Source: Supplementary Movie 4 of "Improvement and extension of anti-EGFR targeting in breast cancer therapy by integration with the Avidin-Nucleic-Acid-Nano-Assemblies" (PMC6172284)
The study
The authors compare the anti-EGFR antibody cetuximab, directly labelled or drug-conjugated, with cetuximab mounted on avidin-nucleic-acid nanoparticles (ANANAS), for delivering cargo to human breast cancer cells. They ask how each enters cells and where it goes.

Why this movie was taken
It follows the directly labelled antibody, without nanoparticles, at later times. Live MDA-MB-231 cells (triple-negative breast cancer, high EGFR, KRAS mutant; label in frame) in a flow chamber were exposed to cetuximab-Atto488 (15.1 µg/mL) for about 10 min at 37 °C, then kept under continuous low flow (0.02 dyn/cm²) of medium without it to wash away unbound antibody. Single panel, 60x objective: green is Atto488 (the antibody label), blue is Hoechst 33342 (nuclei), grey is phase contrast. One frame every 6 min; the printed clock runs from 60 to 414 min, on the time scale of the exposure experiment. Scale bar 20 µm.

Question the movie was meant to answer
Where is the labelled antibody on or in the cells from 1 h after exposure, and does its distribution or amount change over the following hours?

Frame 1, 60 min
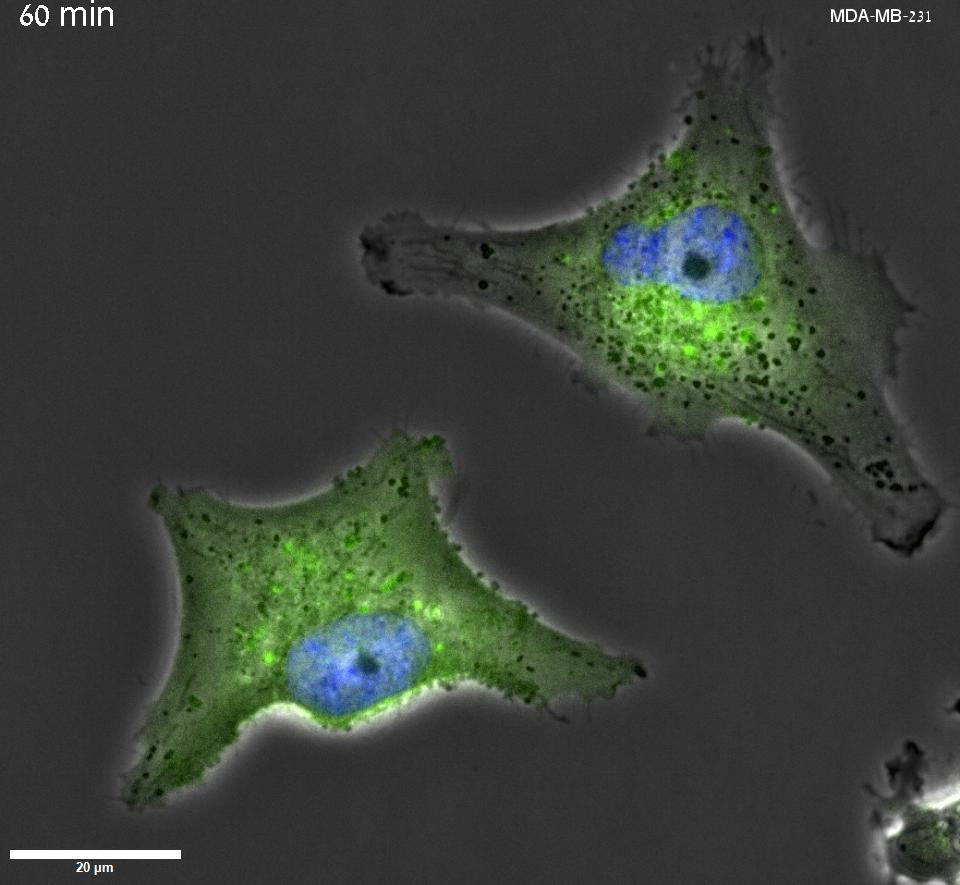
These are two spread, mesenchymal-looking MDA-MB-231 cells, with part of a third at the edge of the field. EGFR in their plasma membrane normally binds EGF, dimerises, signals and is endocytosed, then is recycled or sent to lysosomes. Cetuximab occupies the ligand-binding site on domain III and blocks EGF without activating the kinase in the usual way. How much bound receptor then enters depends on the cell: uptake was minimal in head-and-neck cancer cells (PMC6970994) but rapid in lung cancer lines (PMC5542198). The KRAS mutation sustains signalling downstream but need not prevent binding or uptake. With free antibody washed away, the movie asks what becomes of one bound pulse: retained, recycled, degraded or lost.

By 60 min, uptake appears well under way. In the upper cell, Atto488 is concentrated in puncta and a hazy cluster beside the lobed nucleus, where late endosomes and lysosomes typically gather, while its long protrusions carry little label. The lower cell has more scattered puncta and a diffuse signal reaching its margins, so it probably keeps more antibody at the surface. Autofluorescence is an unlikely source: in the study's earlier movie the same cells show no such signal before antibody arrives and are diffusely labelled straight after washout. Neither nucleus shows more than a haze like that of the surrounding cytoplasm. Many phase-dark granules are unlabelled, probably lipid droplets or other vesicles; they too were present before exposure. Atto488 reports the dye, so it cannot show whether the antibody is intact.

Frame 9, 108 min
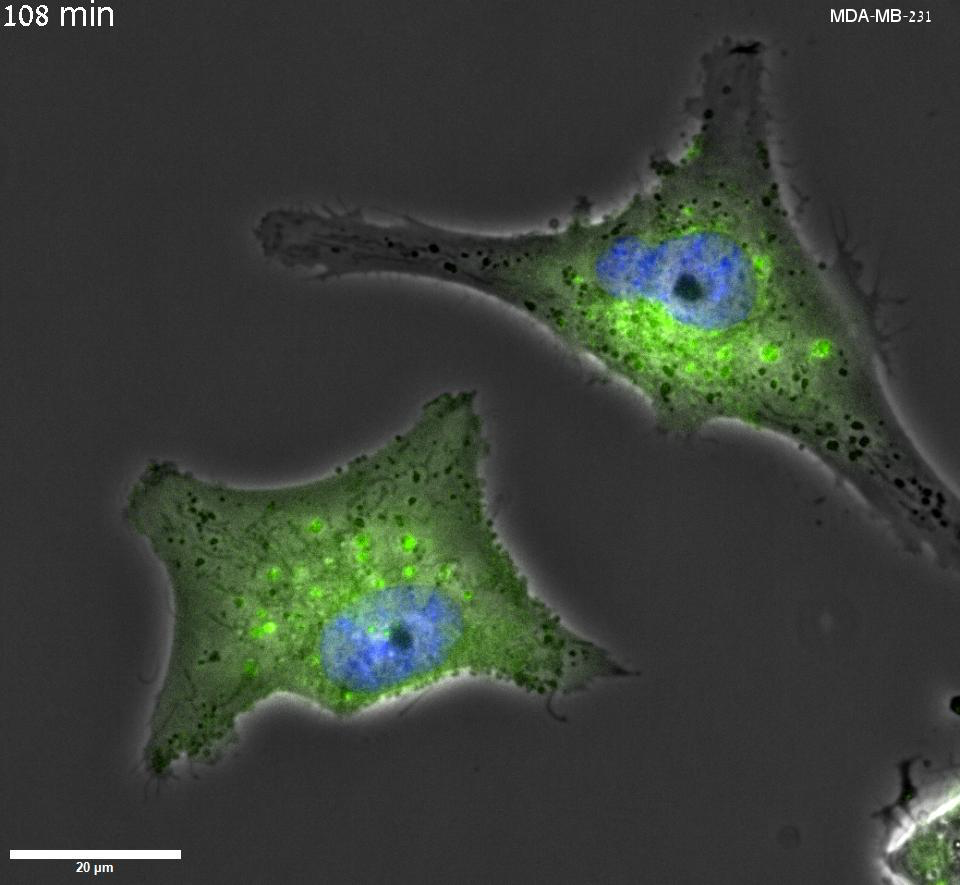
The cells are probably consolidating the antibody they have already taken up into larger, brighter endocytic compartments. In the lower cell, discrete round Atto488 bodies of roughly 1–2 µm stand out where fine puncta lay before, and the typical bright body grows about one and a half times in area; their number does not clearly fall, so growth by continued delivery is as likely as merging. The upper cell keeps its dense juxtanuclear cluster but gains a few bodies of about 2 µm, some lying apart from it. With free antibody washed away, this fits fusion and maturation of endosomes toward late endosomes or lysosomes, though tightly packed small vesicles would look similar in widefield. Atto488 is generally regarded as fairly pH-tolerant, so acidification should hide little; dequenching during proteolysis could even brighten it.

The lower cell's diffuse signal persists to its margins, so a surface or recycling pool may remain. The few puncta over its nucleus probably lie above or below it and are not evidence of nuclear entry.

Both cells remain spread and motile. The upper cell extends one protrusion by about 12 µm, still with little label, while the lower cell's nucleus moves nearly 5 µm inward from its margin, so uptake has not visibly impaired the migration machinery.

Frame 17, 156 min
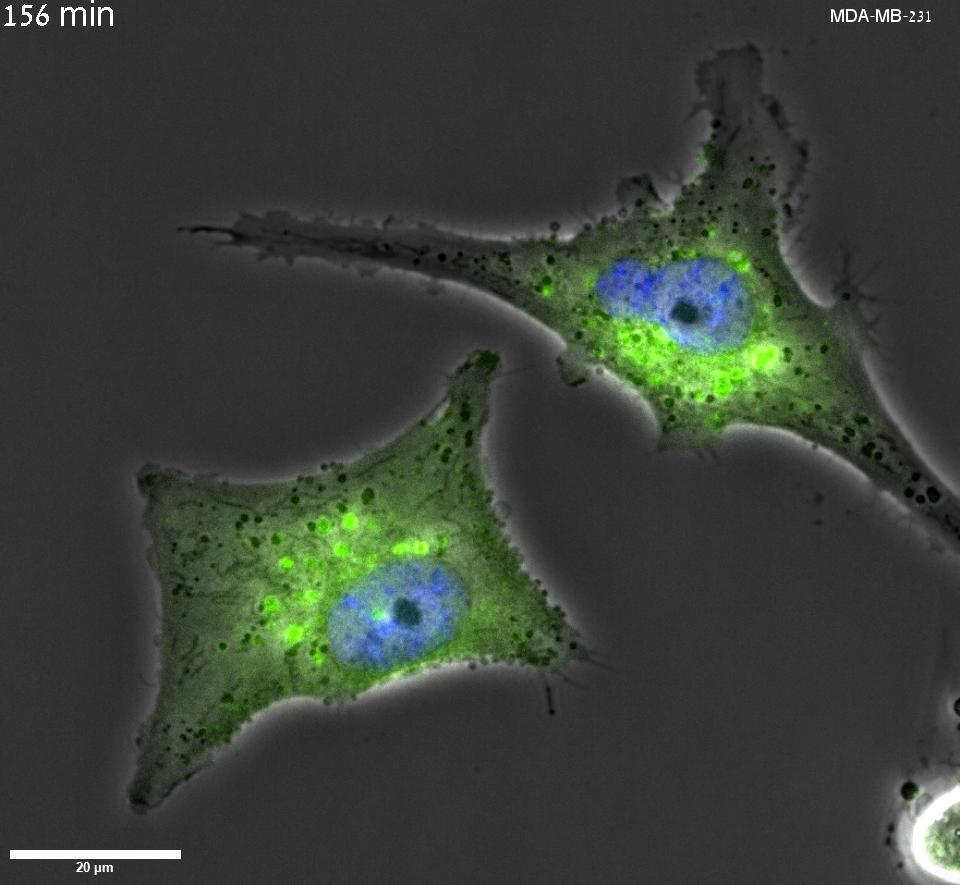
The cells keep concentrating the internalised antibody in large compartments near the nucleus. In the upper cell, two separate Atto488-bright bodies beside the cluster draw closer, and by 156 min only one prominent body, about 3 µm across, remains there. This suggests fusion, though clustering or overlap in depth is possible. The lower cell's bodies grow and brighten, many to about 2 µm, but they stay on the side of the nucleus where its puncta already lay at 60 min and hold their distance of about 5 µm from it. The gain here is therefore cargo per compartment rather than visible inward transport. Phase contrast gives several bodies a bright outline, but the label itself appears to fill them, so no retention on the limiting membrane is evident.

The lower cell's diffuse signal persists, so consolidation is incomplete. Both cells continue remodelling: the upper cell's long protrusion narrows and lengthens, its body makes transient, weakly labelled ruffles, and the lower cell extends a corner toward its neighbour while retracting another process. The lower nucleus shifts about 3 µm farther into its cell. The edge cell has rounded up, from mitosis or loosened adhesion; its chromosomes are out of view.

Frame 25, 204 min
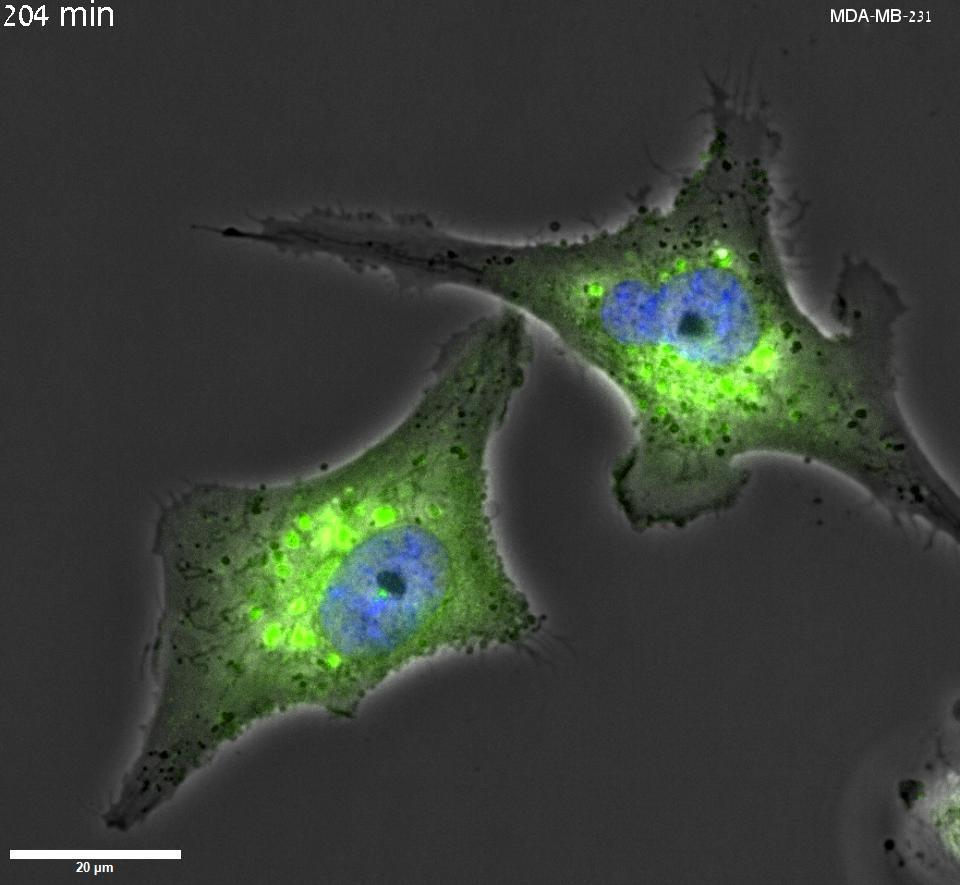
The lower cell now builds a juxtanuclear cluster of internalised antibody, converging on the arrangement its neighbour reached earlier. Label over and within about 8 µm of the nucleus rises from about half to over 60% of this cell's total, while the outermost cytoplasm dims by roughly a third. Label is thus moving from a dispersed pool into perinuclear bodies, helped by the cell narrowing; the bodies themselves come only slightly closer. A short row beside the nucleus gives way to one larger body, suggesting homotypic fusion of late endosomes or lysosomes, although overlap in depth could mimic it. Total label shows no obvious loss, so dye is retained; this does not establish that the antibody is intact.

The nucleus itself turns by about 20°, mostly after 186 min, and shifts about 3 µm toward the neighbour as the cell repolarises. The small punctum over it shifts relative to the nucleolus by more than this rotation would produce, supporting a position above or below rather than inside.

The cell's leading corner advances about 6 µm to meet or nearly touch its neighbour; a ruffle there briefly carries label, perhaps surface antibody on folded membrane. The upper cell's underside ruffles, retreats, then extends a broad, weakly labelled lamellipodium. The edge cell flattens by 174 min, so its rounding was temporary; division remains unconfirmed.

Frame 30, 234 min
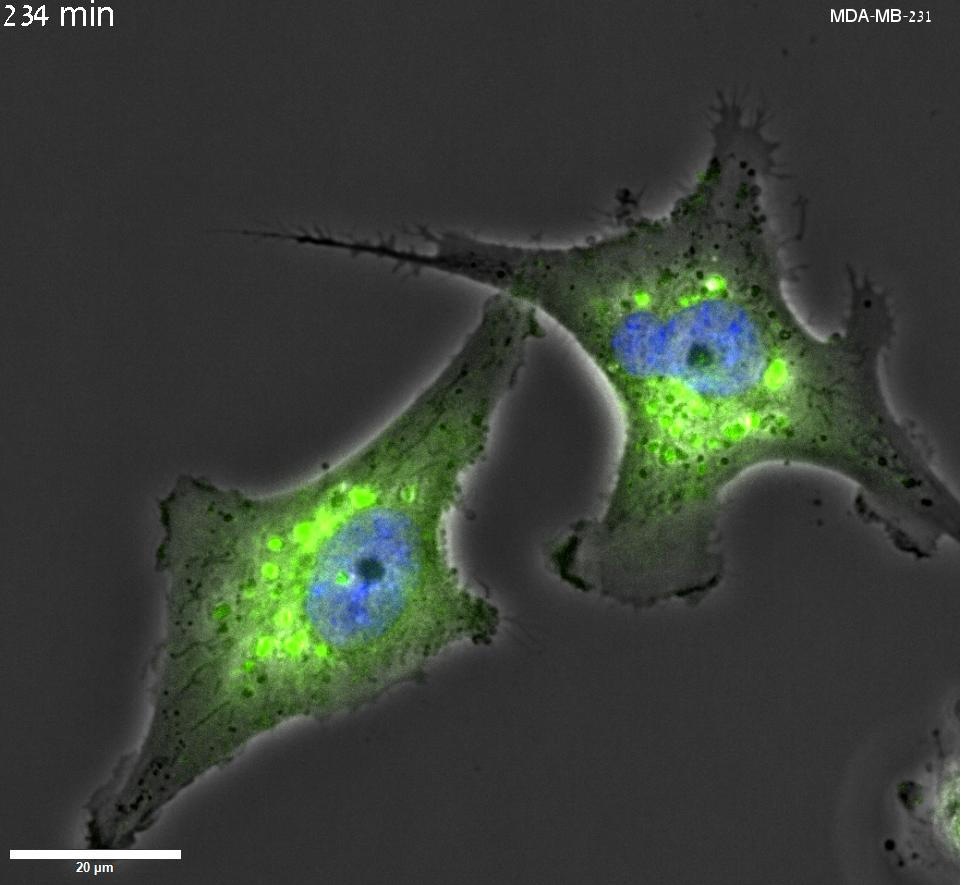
The upper cell is migrating toward its new underside front while carrying its internalised antibody with it. Its lamellipodium advances about 8–9 µm, fastest in the middle of the interval, then slows as one corner folds into a ruffle. This is presumably Arp2/3-driven actin assembly. The nucleus and Atto488 cluster follow by about 3–4 µm, while the opposing long protrusion loses its flanking lamella and thins. The thin front excludes vesicles and stays weakly labelled, so little bound antibody is evident on this advancing membrane.

The cluster itself becomes more distinctly granular, with several large bodies, consistent with continued maturation into large late endosomes or lysosomes, though a focus shift could sharpen them. One body near the small nuclear lobe shuttles and ends nearer the cleft, so these compartments remain mobile.

The lower cell keeps its cluster while one margin draws inward; its diffuse signal is weaker at the periphery than at the start but still present. The body over its nucleus runs out from about 2 to 5 µm from the nucleolus by 228 min, then returns to about 3 µm: a back-and-forth excursion that again favours a position above or below. No clear loss of total label is visible.

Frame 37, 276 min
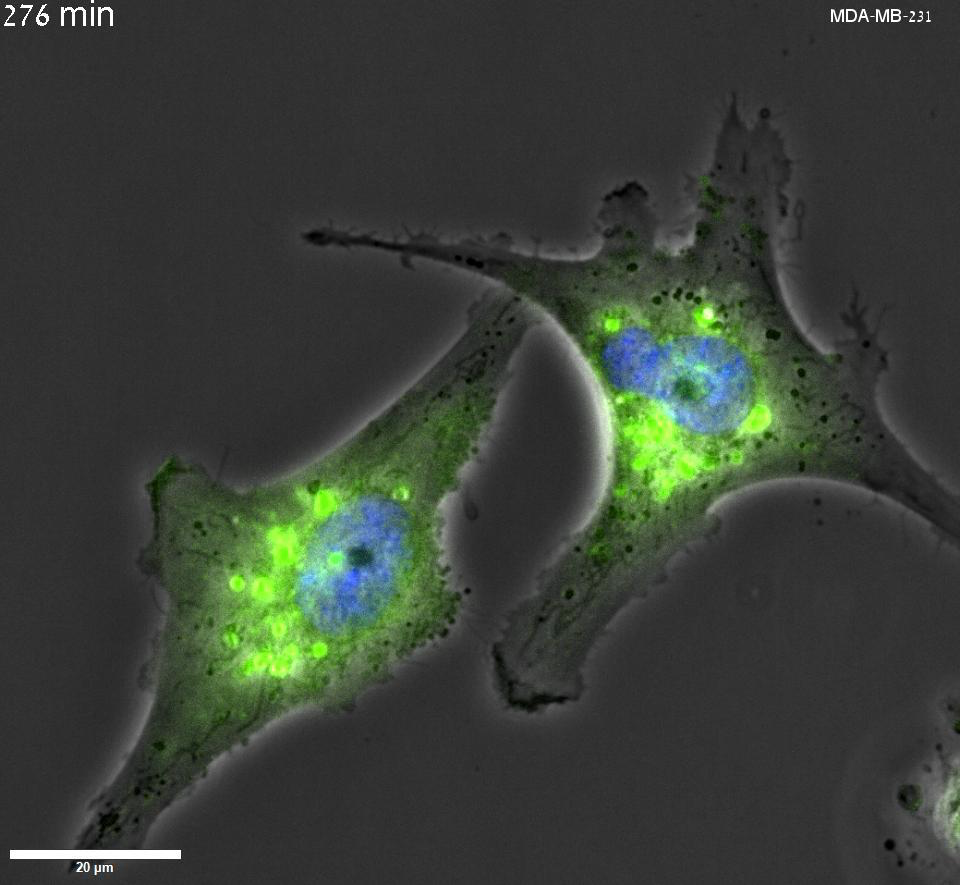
The upper cell turns its broad front into a polarised protrusion and draws its interior along with it. The leading edge advances roughly 12 µm in 42 min, veering toward the lower cell's side and narrowing to about half its width. The nucleus and Atto488 cluster follow by about 4 µm. Phase-dark granules and a few weakly labelled vesicles enter the previously vesicle-free lamella, probably along microtubules, but most antibody stays juxtanuclear. The long protrusion pulls back about 8 µm overall, yet twice re-expands a lamella, and another arm also flares, so the cell keeps several competing fronts.

Diffuse Atto488 over this cell's nucleus, including around the nucleolus, rises by about a quarter, fastest between 252 and 264 min. Labelled membrane or vesicles above or below the nucleus are the likeliest source, perhaps as the cell body thickens; EGFR has been reported in nuclei elsewhere, but widefield cannot establish that here.

The lower cell's perinuclear band resolves into separate groups of large bodies, so clustering remains dynamic. Its remaining diffuse signal stays roughly steady at the periphery, with no obvious loss of total label.

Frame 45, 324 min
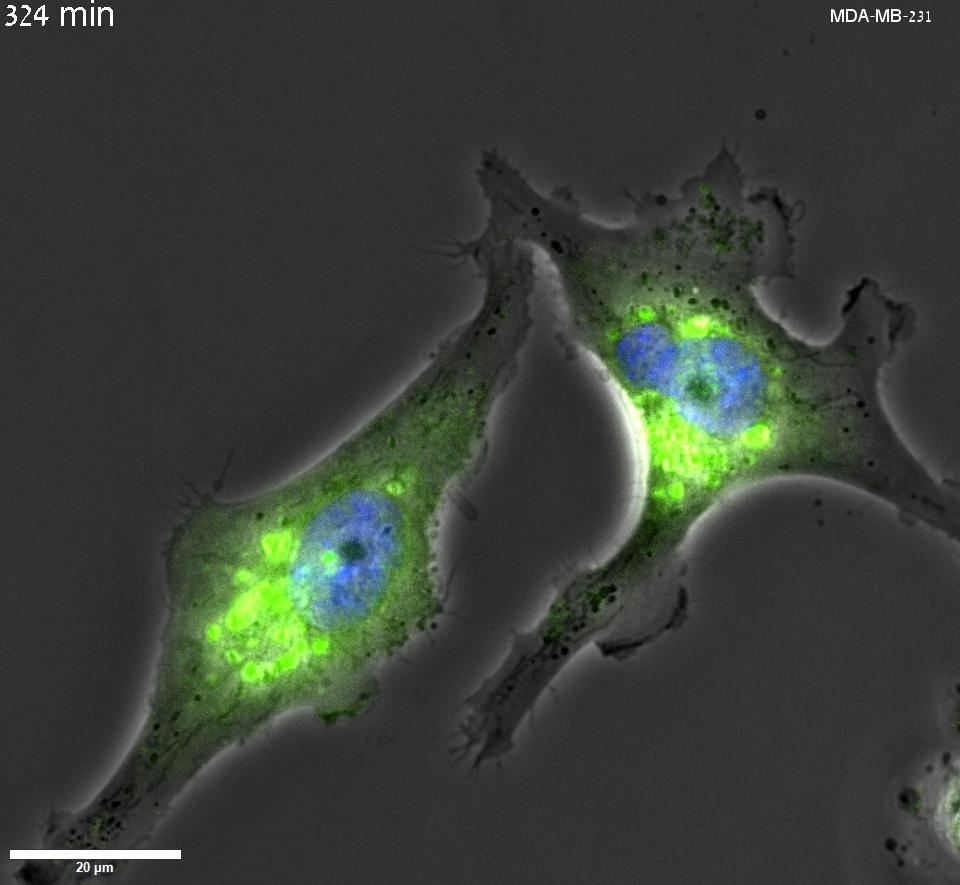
The lower cell reverses the separation of its antibody-containing bodies: Atto488 compartments regroup, most tightly after 306 min, into one dense mass at the tail-facing end of the nucleus. The spread of bright label falls from about 7 to 6 µm, but its centre moves toward the tail, so this is gathering plus relocation rather than simple approach to the nucleus. Probably dynein and lysosomal tethering hold the bodies together near the centrosome, whose position is not marked. Individual bodies remain distinguishable, so this is mainly clustering, with fusion unproven. In the upper cell only dim vesicles enter the arms, and most label stays juxtanuclear. Diffuse signal persists, with no obvious loss of label.

The upper cell abandons its long protrusion, whose tip snaps back about 7 µm by 294 min, almost all of it after 288 min, presumably as adhesions release and myosin II contracts. Its opposite front advances until about 318 min, then narrows to a fibre-tipped arm, slips back and sprouts a side ruffle. Its nucleus first follows that front by about 2 µm until about 294 min, then reverses and ends some 1.5 µm displaced from its starting point, away from the front, so that polarity was temporary. The cells remain in contact, or nearly so, at one corner while a cleft opens beside it. Retained antibody has not stopped protrusion or retraction.

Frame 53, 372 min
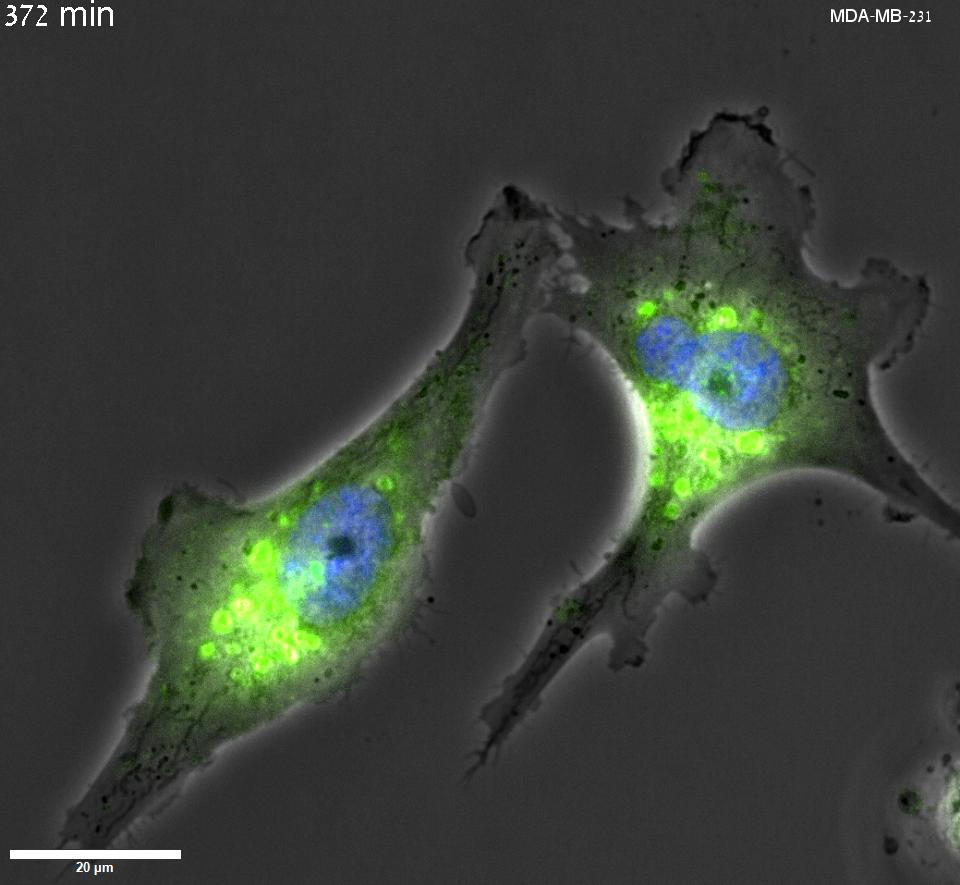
The upper cell shifts its main migratory effort to the side opposite the arm that narrowed in the last interval. There it broadens and extends a lamellipodium by about 4–5 µm, mostly after 354 min, probably by Arp2/3-driven actin assembly. Its nucleus follows by about 2.5 µm, while the old arm briefly swells at its tip, then thins to a fibre. Most antibody stays in the juxtanuclear cluster, but several labelled bodies extend into the arm's neck, so these compartments remain mobile; the new front carries only weakly labelled vesicles.

The lower cell keeps its antibody mass beside the nucleus. Individual bodies within it become easier to distinguish, yet the mass as a whole does not spread, so packing shifts locally without wholesale fusion or dispersal. The body overlying its nucleus moves about 2 µm relative to the nucleolus, toward the mass. This cell draws in its far tail and ruffles a side corner. The cells' contact broadens, closing the earlier cleft behind a ruffled ridge. Diffuse signal persists, with no obvious loss of dye.

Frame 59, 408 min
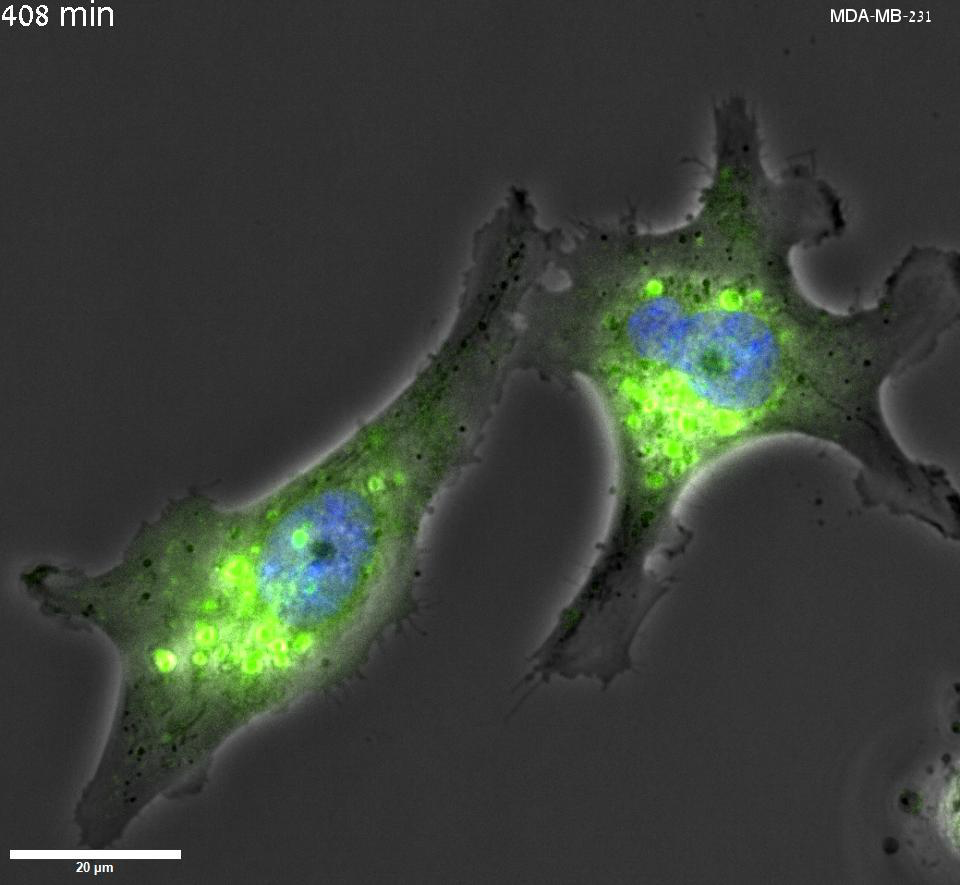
The lower cell opens a new front and shifts its interior toward it. From about 378 min a ruffled corner becomes a narrow, ruffle-tipped arm whose tip lies roughly 12 µm farther out by 408 min than at 372, probably through actin assembly. Its nucleus follows by about 2.5 µm. Its Atto488 mass rearranges beside the nucleus with little overall spreading, and one bright body ends about 5 µm farther out on that side. This fits kinesin-driven outward movement or dragging by the cell's remodelling, yet the new arm itself carries little label. The body overlying the nucleus first drifts back to the edge of the mass, reaching over 5 µm from the nucleolus by 402 min. At 408 min a similar body sits beside the nucleolus again, a jump of about 5–6 µm in 6 min if it is the same compartment, well within microtubule-motor speeds.

The upper cell narrows its recent lamellipodium to an arm while ruffles flare beside it. It also retracts its opposite fibre-tipped arm, which re-spreads a lamella, and fills the cleft at the contact with a sheet advancing about 6 µm, after one failed attempt. Its antibody cluster travels with the nucleus.

Nearly seven hours into the experiment, most dye remains in large, probably late endosomal or lysosomal bodies, with no obvious loss; antibody integrity remains unknown.

